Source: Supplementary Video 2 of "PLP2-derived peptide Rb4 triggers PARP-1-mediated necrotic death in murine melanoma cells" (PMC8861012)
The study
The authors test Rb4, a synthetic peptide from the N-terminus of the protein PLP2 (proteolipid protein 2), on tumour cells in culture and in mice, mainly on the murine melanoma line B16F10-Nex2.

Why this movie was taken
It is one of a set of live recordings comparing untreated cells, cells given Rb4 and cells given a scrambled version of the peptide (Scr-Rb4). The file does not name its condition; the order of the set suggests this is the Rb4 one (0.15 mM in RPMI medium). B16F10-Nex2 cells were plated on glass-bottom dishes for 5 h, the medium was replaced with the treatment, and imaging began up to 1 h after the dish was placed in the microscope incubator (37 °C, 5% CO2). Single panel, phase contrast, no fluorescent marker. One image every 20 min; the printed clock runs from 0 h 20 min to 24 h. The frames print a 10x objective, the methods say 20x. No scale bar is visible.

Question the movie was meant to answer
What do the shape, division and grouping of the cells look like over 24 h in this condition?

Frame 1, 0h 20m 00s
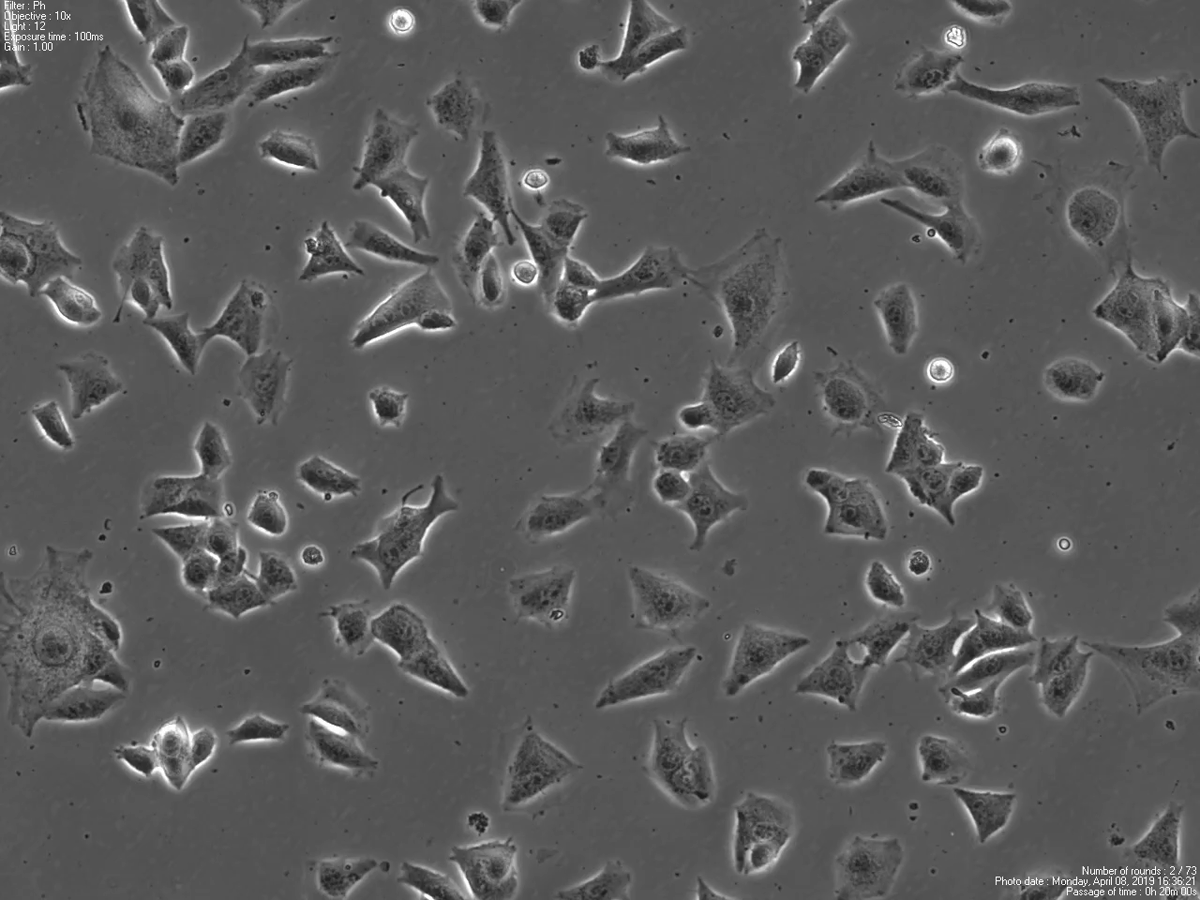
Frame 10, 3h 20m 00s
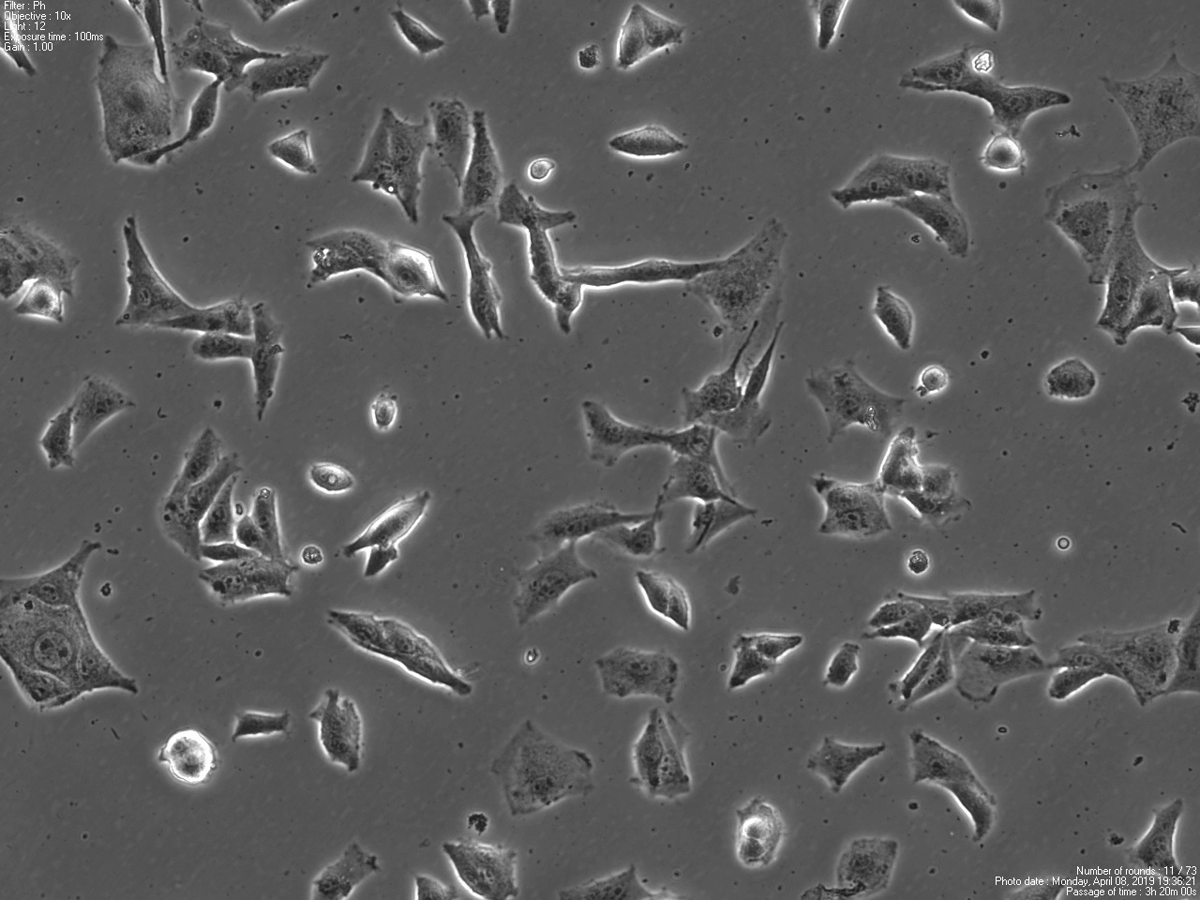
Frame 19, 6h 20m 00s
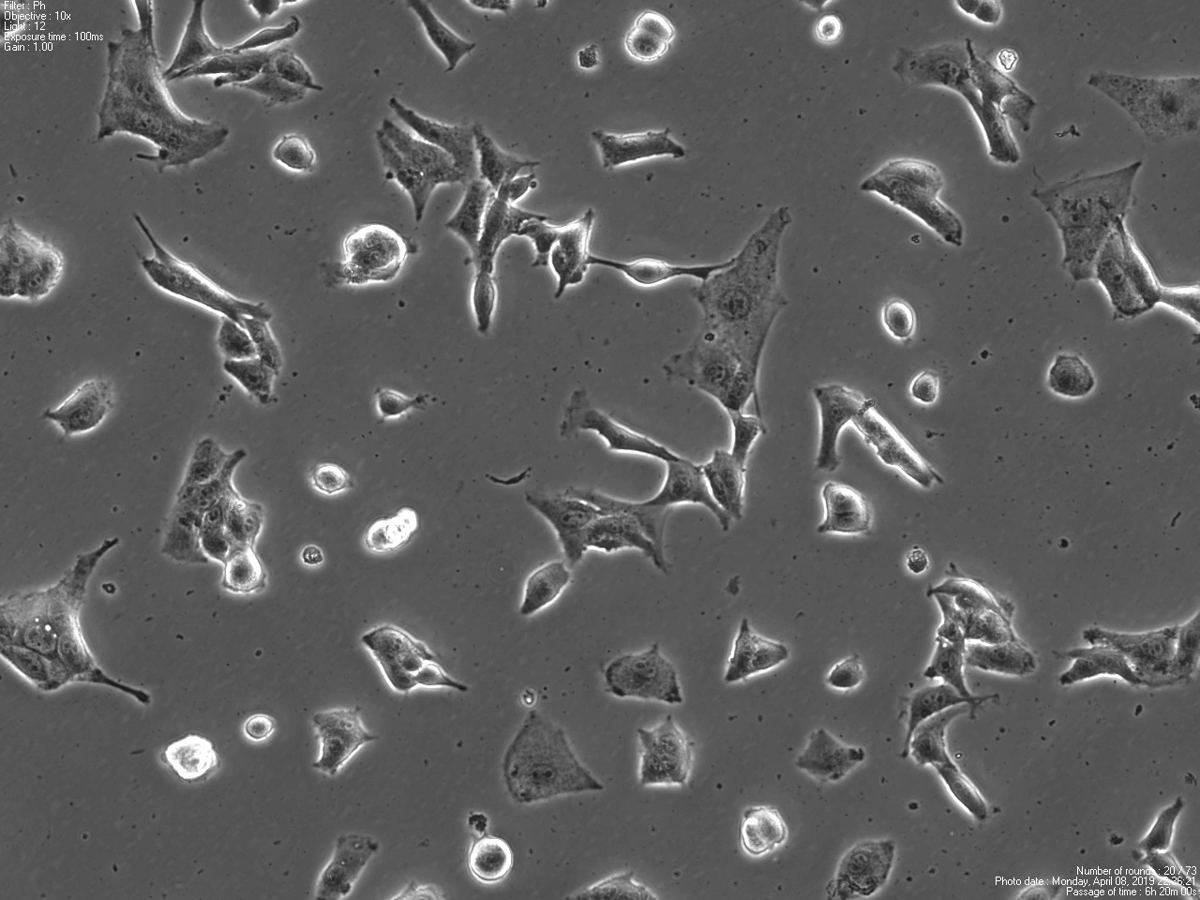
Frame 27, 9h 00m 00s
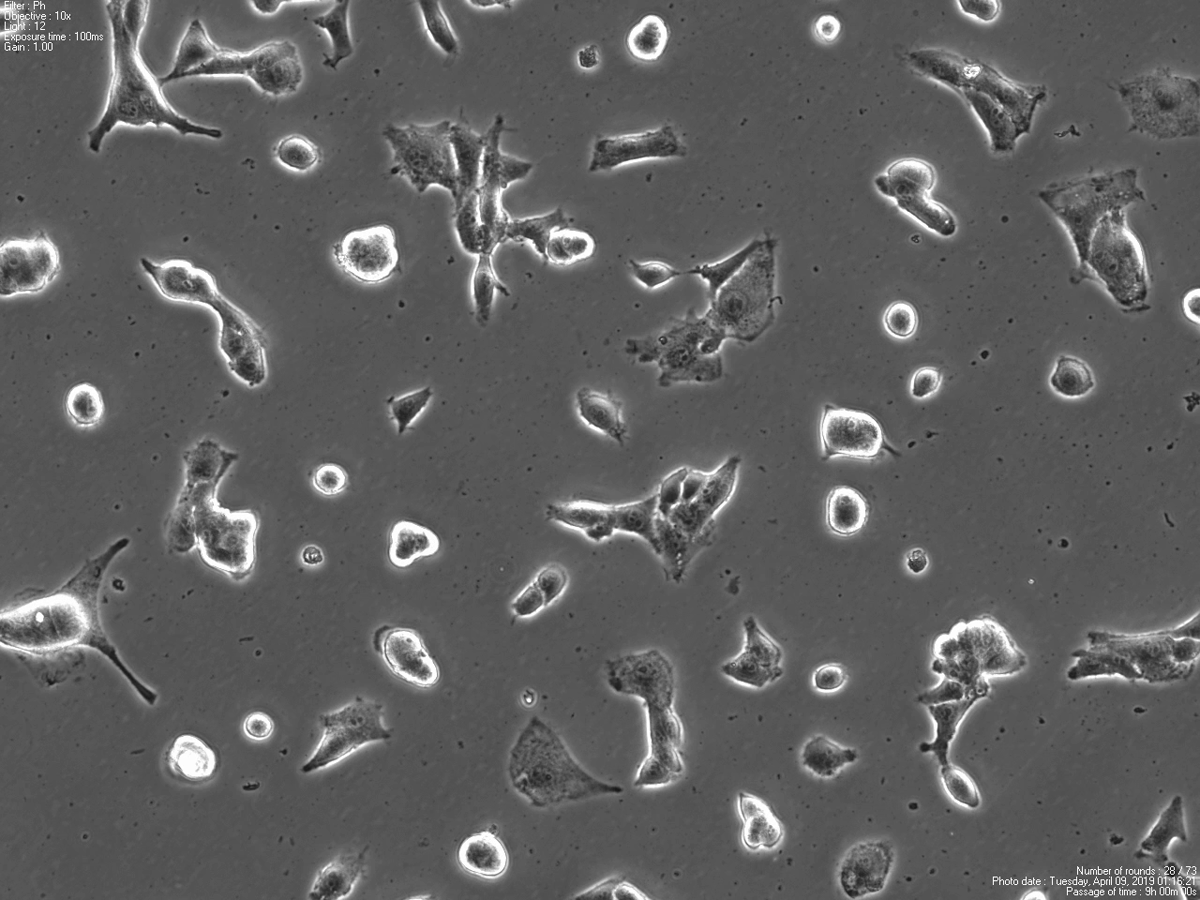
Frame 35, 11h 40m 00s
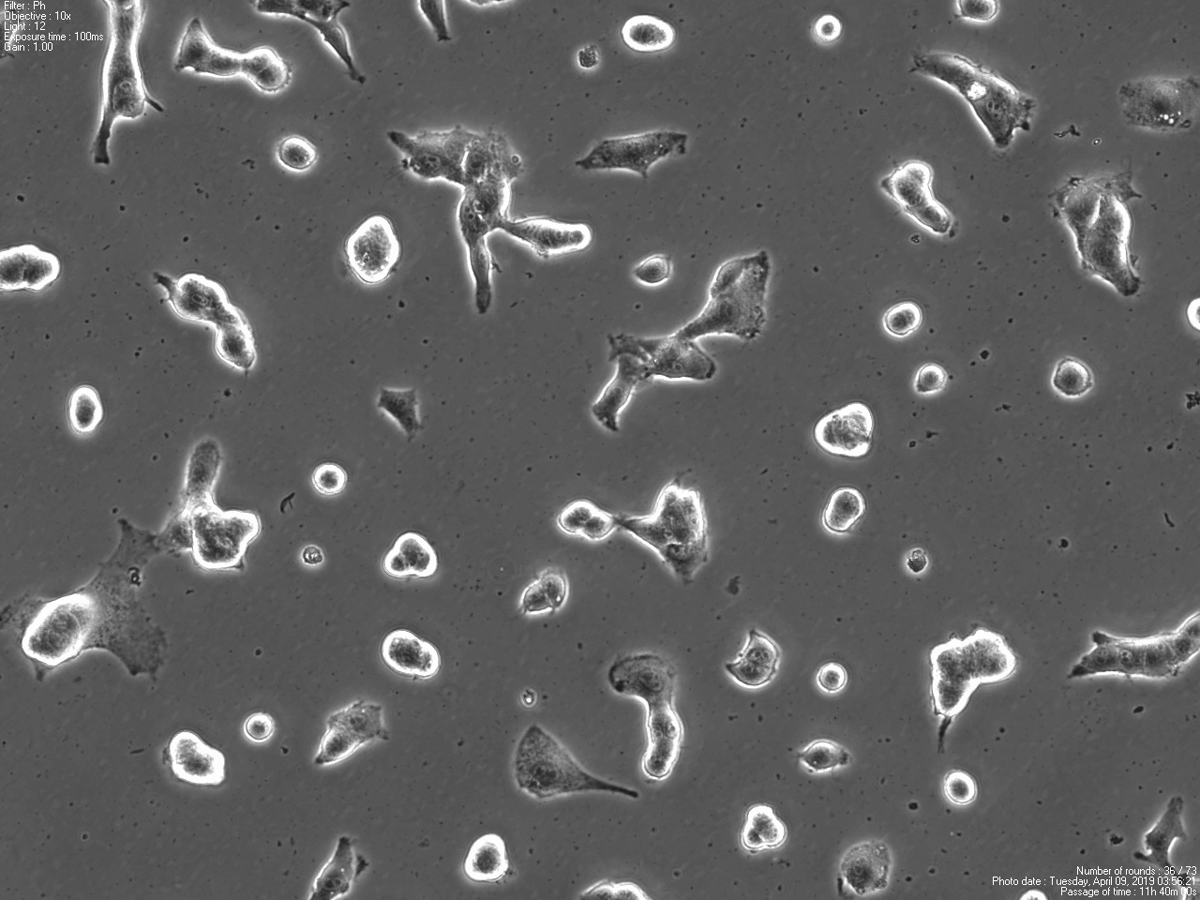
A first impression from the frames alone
Daughter respreading switches off between roughly 6h and 9h while furrowing continues. Pairs born at 1h to 2h 20min flatten within about 40 min. Pairs or lobed bodies formed from about 9h 40min draw back into compact bodies. The mitotic machinery still works, so the step lost is re-adhesion or protrusion after mitosis. Delayed onset over hours is unlike rapid membrane lysis by a peptide. It fits slow uptake, depletion of adhesion proteins or a signalling change (inference).

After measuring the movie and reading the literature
Late daughters stay round because mothers already were
In one field of melanoma cells apparently given the peptide, cells draw in and clump without dividing, and in 15 of 18 divisions the daughters returned to the shape the mother had, flat or round, so a separate loss of spreading after division is not needed.

Tests that could not be run come first. There is only one movie of this condition, its identity as the Rb4 dish is inferred, and the comparison movies were made on other days. No adhesion or actin marker is present, so cause is untested. Scoring was not blinded.

The first reader proposed that daughters lose the ability to spread between 6 and 9 h. I examined the whole field in consecutive frames to 16 h and every second frame after that, and listed 18 division-like events.

The contrast is partly real. All 6 early pairs (1-4 h) flatten; 5 of 7 late pairs (9-15 h) stay round. In the comparison movies 6 of 6 late pairs flatten.

A timed switch does not fit. Two of 7 late pairs flatten, at 9 h and 15 h. Three of 5 middle pairs stay round, but those bodies were already drawing in before they divided. A lone non-dividing cell rounds at 4h20, spreads again and stays spread past 16 h. The whole field loses spread area gradually.

What fits better is the mother's own state. Four of the 5 late round pairs came from mothers already round or semi-round. The body that furrows at 10h40 was compact 2h40 earlier, and the one at 11h20 over 4 h earlier; each began as two flat neighbours or nuclei that compacted without dividing. In 15 of 18 events daughters return to the mother's state. In 11 measurable events the mother's halo predicts the daughters' (0.78 for 1 h windows, 0.83 for 2 h), also after allowing for clock time, and with any one event removed.

Three results speak against a strict rule. One cell at 15 h was spread 80 min before dividing, and its daughters stayed round. Two middle events are ambiguous: one started from a cell flat at 2h20; the other gave at least one daughter that rounded about three hours later. And pairs are rounder than their mothers in 10 of 11 events over the 2 h windows. A general retraction would give this, but a small extra loss at division is not excluded.

The biology is known. Daughters re-occupy the mother's footprint (PMC7614879), and interphase cells round after partial loss of adhesion (PMC10165398). The source reports round clusters and says treated cells 'did not replicate'; the movie shows clear divisions up to 15 h, without net growth. That correction, from one field, is what remains.

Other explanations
1. A step specific to post-mitotic re-adhesion is lost between 6 and 9 h. For: 5 of 7 late pairs stay round, one of them from a mother recently spread; pairs are rounder than mothers in 10 of 11 over the 2 h windows. Against: 2 of 7 late pairs flatten, 3 of 5 middle events were already drawing in before division, and 4 of 5 late round pairs had mothers already round or semi-round. 0.08. A weaker form, in which division adds somewhat to a general retraction, is not excluded: 0.12.
2. Many late lobes are rearrangement or blebbing of multi-cell clumps. For: two or more cells traceable in 3 of 3 bodies traced back. Likely contributes; as the whole explanation 0.03.
3. Dish, medium or imaging artefact. For: different day from the controls. Against: Fig. 1, 4C and 6A show rounded clusters in other Rb4 samples. 0.02.
4. Cells already dead. Against: they furrow up to 15 h; the paper's necrosis markers are at 16 h. Negligible.

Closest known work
PMC7614879 (opened), the nearest: daughters respread along retraction fibres to re-occupy the mother's footprint, and loss of substrate adhesion changes this. Same rule; differs in being MCF10A with Ras, with no peptide.
PMC10165398 (opened): interphase cells round actively after partial loss of adhesion. Same kind of rounding; differs in using Accutase.
PMC8861012 (opened): the source; rounding and clusters reported, division denied.
PMC10104879 (abstract only): mitotic cells weaken matrix adhesion and strengthen adhesion to neighbours.
PMC6355703, PMC4585759 (abstracts only): other anti-melanoma peptides, acting on microtubules.
Left as new: only that these two known behaviours appear together, with continuing division, in one field of B16F10-Nex2 cells in the presumed Rb4 condition.

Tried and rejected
Footprint comparison with controls beyond a qualitative statement: contrast differs and cells become confluent. Area following failed for daughters that move or touch neighbours (zeros), so 7 of 18 events are scored by eye only. A search for single round cells dividing after frame 54 used misplaced crops and supports no claim. Long-lived round bodies at frames 18-43 of the control were not counted as divisions. A strict rule that daughters always copy the mother was rejected by the frame-45 chain-end cell.

